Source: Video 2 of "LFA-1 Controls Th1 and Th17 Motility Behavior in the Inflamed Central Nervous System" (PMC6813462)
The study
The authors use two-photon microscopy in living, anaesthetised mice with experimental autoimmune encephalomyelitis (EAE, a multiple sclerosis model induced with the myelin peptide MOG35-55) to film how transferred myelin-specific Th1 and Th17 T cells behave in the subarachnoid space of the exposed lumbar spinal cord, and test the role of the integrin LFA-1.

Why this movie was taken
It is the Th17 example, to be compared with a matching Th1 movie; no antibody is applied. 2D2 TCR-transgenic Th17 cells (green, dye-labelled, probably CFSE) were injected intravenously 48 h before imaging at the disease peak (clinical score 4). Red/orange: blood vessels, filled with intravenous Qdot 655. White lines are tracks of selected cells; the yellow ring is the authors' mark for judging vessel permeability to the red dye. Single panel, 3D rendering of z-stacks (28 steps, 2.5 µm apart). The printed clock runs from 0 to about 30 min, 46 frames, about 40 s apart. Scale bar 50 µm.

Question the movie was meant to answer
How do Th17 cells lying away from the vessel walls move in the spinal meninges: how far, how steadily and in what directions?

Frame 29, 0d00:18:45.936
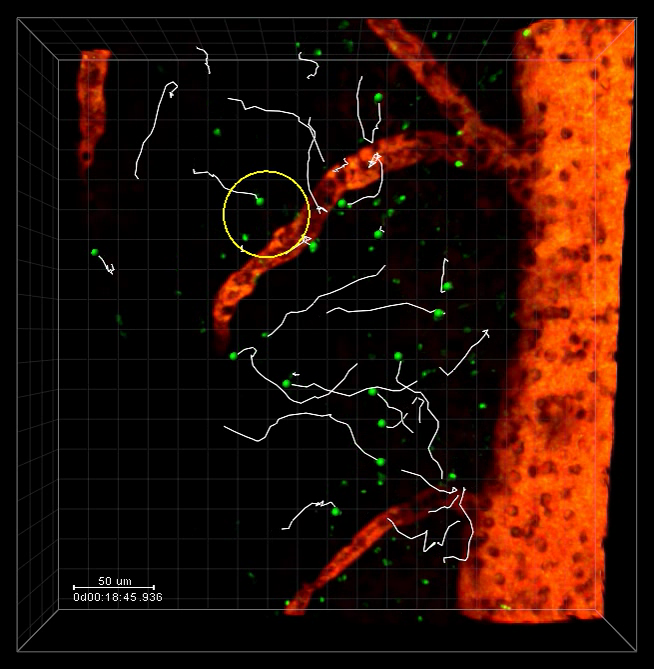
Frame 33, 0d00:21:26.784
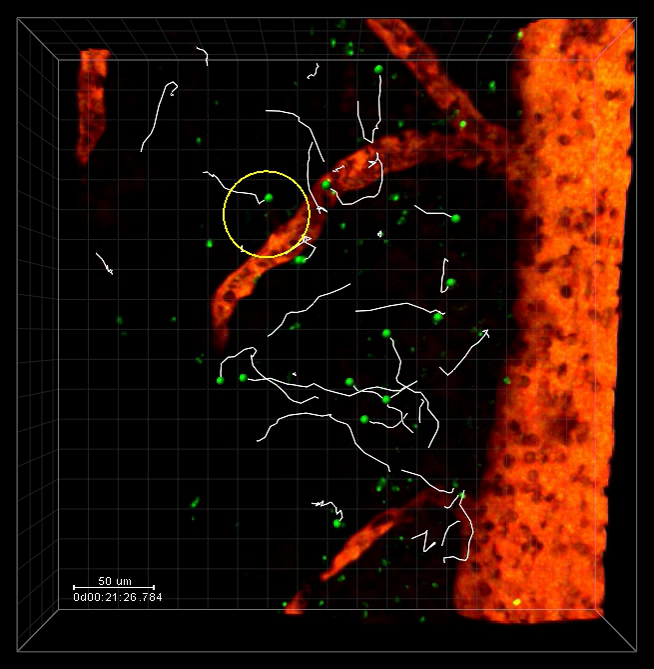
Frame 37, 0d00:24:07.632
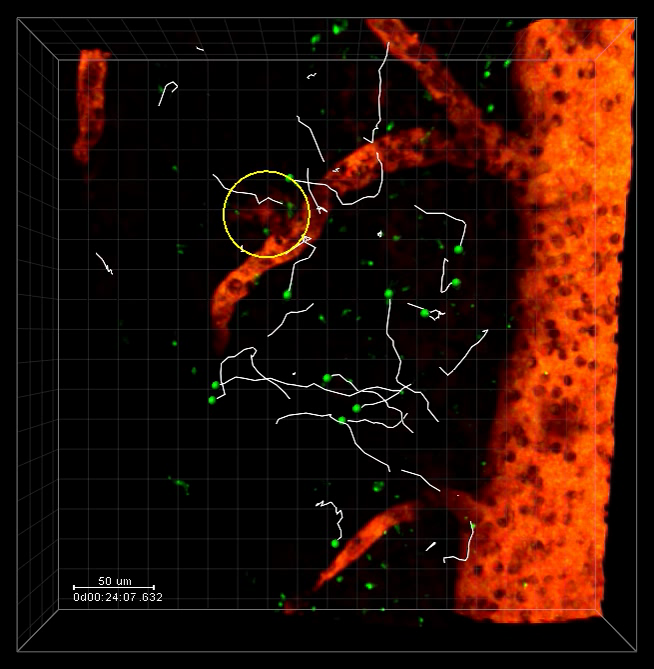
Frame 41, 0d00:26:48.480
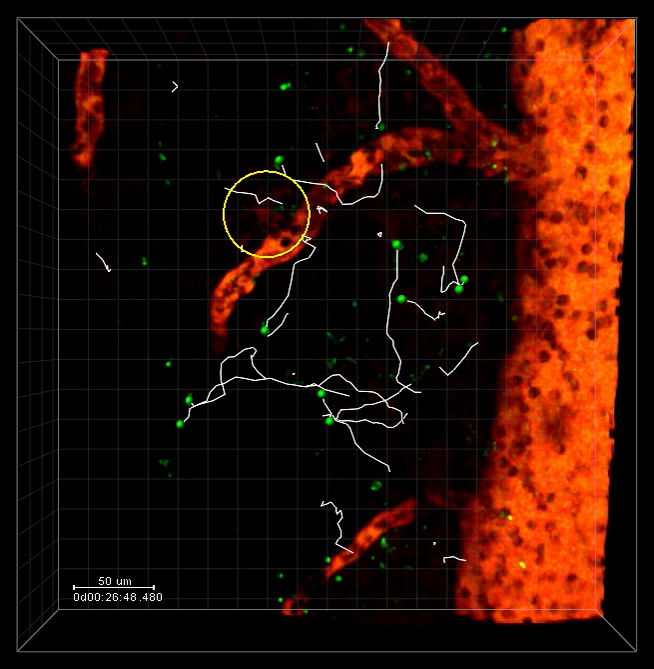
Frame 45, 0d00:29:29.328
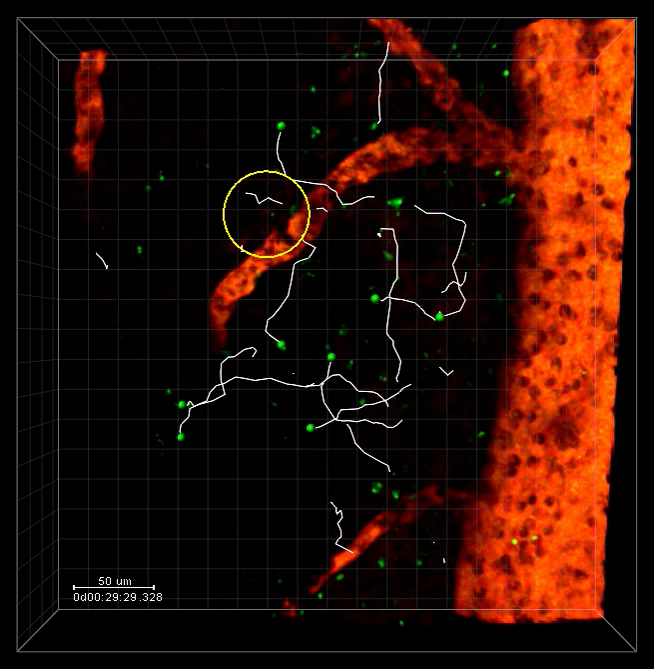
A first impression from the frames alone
The tracked Th17 cell inside the ring is lost in the same short window in which the Qdot patch appears around its position. Frames: a marked cell sits inside the ring through frame 35. By frame 37 the Qdot patch occupies that place, and only the old track remains, with no marker seen afterwards. The notes mention a cell already inside but not that its track ends there. Inference: a shared cause is possible, such as plasma outflow displacing the cell, local injury or cell death at the breach, or a small local depth shift that hides the cell and reveals a vessel. Many tracks end elsewhere without leakage, so coincidence is a serious alternative.

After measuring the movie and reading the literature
Tracked cell's marker ends beside sudden vessel leak
The marker on one T cell vanishes 40 seconds after dye bursts from a nearby vessel, but six other markers in the same movie end in the same way away from that leak, so the match is most likely chance rather than a cell swept away or destroyed.

The raw z-slices needed to see where this cell went are not available. What follows rests on one cell, one leak and a projected movie.

In the inflamed meninges of the spinal cord, a small vein suddenly lets plasma tracer out into the subarachnoid space. The first reader noticed that a followed Th17 cell vanishes there at about the same time and asked whether the leak displaced or destroyed it.

The leak is real and abrupt. Red at the patch core jumps from 23 to 182 display units between frames 35 and 36 and is back to 11 by the end, while vessels elsewhere stay in place. The cell is still marked in frame 36, about 18 pixels from the patch core, having stepped 11.7 pixels after minutes of near arrest. Other markers step as far in that interval.

What goes in frame 37 is first of all a drawn tracking sphere. In the last frame all spheres are removed and the raw cells below are irregular and often dimmer. Dye is left ahead of the last marker in frame 37: 1684 units against at most 568 in 12 nearby frames. It is dimmer than 7 of 8 control cells and near background by frame 39. So the dye does fade, over about two frames; why is untested.

Is that unusual? In frames 26-44, 7 true marker losses occur in 192 marker-frames, and 6 of the 7 lie outside the ring, one in the very same step. A loss within any three frames has about an 11% chance per marker, low but not remarkable in a movie searched for oddities.

Movie 1 is the same recording seen through the Th1 dye. There, 0 of 2 tracked Th1 cells are lost at this leak: one stays at the edge, the other enters the patch. At the separate leak in Movie 6, 0 of 2 tracked cells are lost. These are a different subset or antibody-treated cells, so they argue against a general effect, not against a special fate of this one cell.

Against my reading stand the timing of the cell's step and elongation, which begin in the onset frame, and the dim remnant. They leave room for displacement by outflow.

The paper reports leakage, manual tracking and difficulty seeing cells where leakage is severe; Fig 4A shows the field without comment on this cell. Sudden local venular leakage is already known in inflamed muscle (PMC5976979).

I conclude that the timing match is real to within one frame, but that a causal loss is not supported. An ordinary track end is most likely.

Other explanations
1. The leak hides the cell (red overlap, scatter) or stops the manual tracking; about 13%. For: the paper says leakage made cells hard to see. Against: red at the last position is low (15-35 units) and small green bodies stay visible in the patch in frame 37.
2. Plasma outflow moves the cell away or out of the imaged depth; about 8%. For: step and elongation in the onset frame, core distance about 14 to 18 px, remnant ahead. Against: step not exceptional (others up to 13.6 px), a small green body at the ring's left moves only about 4 px, a tracked Th1 cell at the edge stays.
3. Death or lysis at the breach; about 3%. For: dim elongated remnant. Against: no lasting debris; no death marker exists in this experiment, so not tested.
4. Depth shift revealing a vessel instead of a leak; about 1%. Against: the patch is mottled, spreads and decays while vessels stay within 0.4 px.

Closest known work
Nearest, opened by keyword: PMC5976979, two-photon imaging of inflamed muscle venules: sudden, local, transient and repeated leakage at one wall site. Same: burst-like local leak. Differs: fMLP and neutrophils in cremaster, no T cell loss.
PMC6813462 (source, opened by keyword): same leak, and leakage hiding cells; this cell not described.
PMC10151683 (opened by keyword): dextran leakage in spinal pial venules at EAE peak; no single event or cell fate.
PMC5387098 (opened by keyword): warns that tracers leak in EAE and blur images.
PMC9827561 (hotspots limit leakage) and PMC11520187 (impaired spinal CSF flow in EAE): search openings only, not opened.
Left as new: nothing established; only the timing match of one track end with one leak.

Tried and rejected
Whole-field drift or brightness jump: rejected. T cells cleared from the patch: Th1 blue there was low from about frame 29, before the leak, and rises from frame 41. First marker detector (saturation count) found no markers in late frames; stripe texture did not separate spheres from raw cells; a filled-disk detector does (8 then 0). My earlier hand estimate of about 9 losses in 204 is replaced by 7 real of 8 flagged in 192. My earlier suggestion that the frame-37 remnant was mostly the static structure is corrected: it exceeds the local background. First script failed on an import. Side note, single case, not pursued: red at the wall point (277,228) rises from 5 in frame 27 to 58 in frame 29, as if the vessel outline bulged about 5 min before the leak.

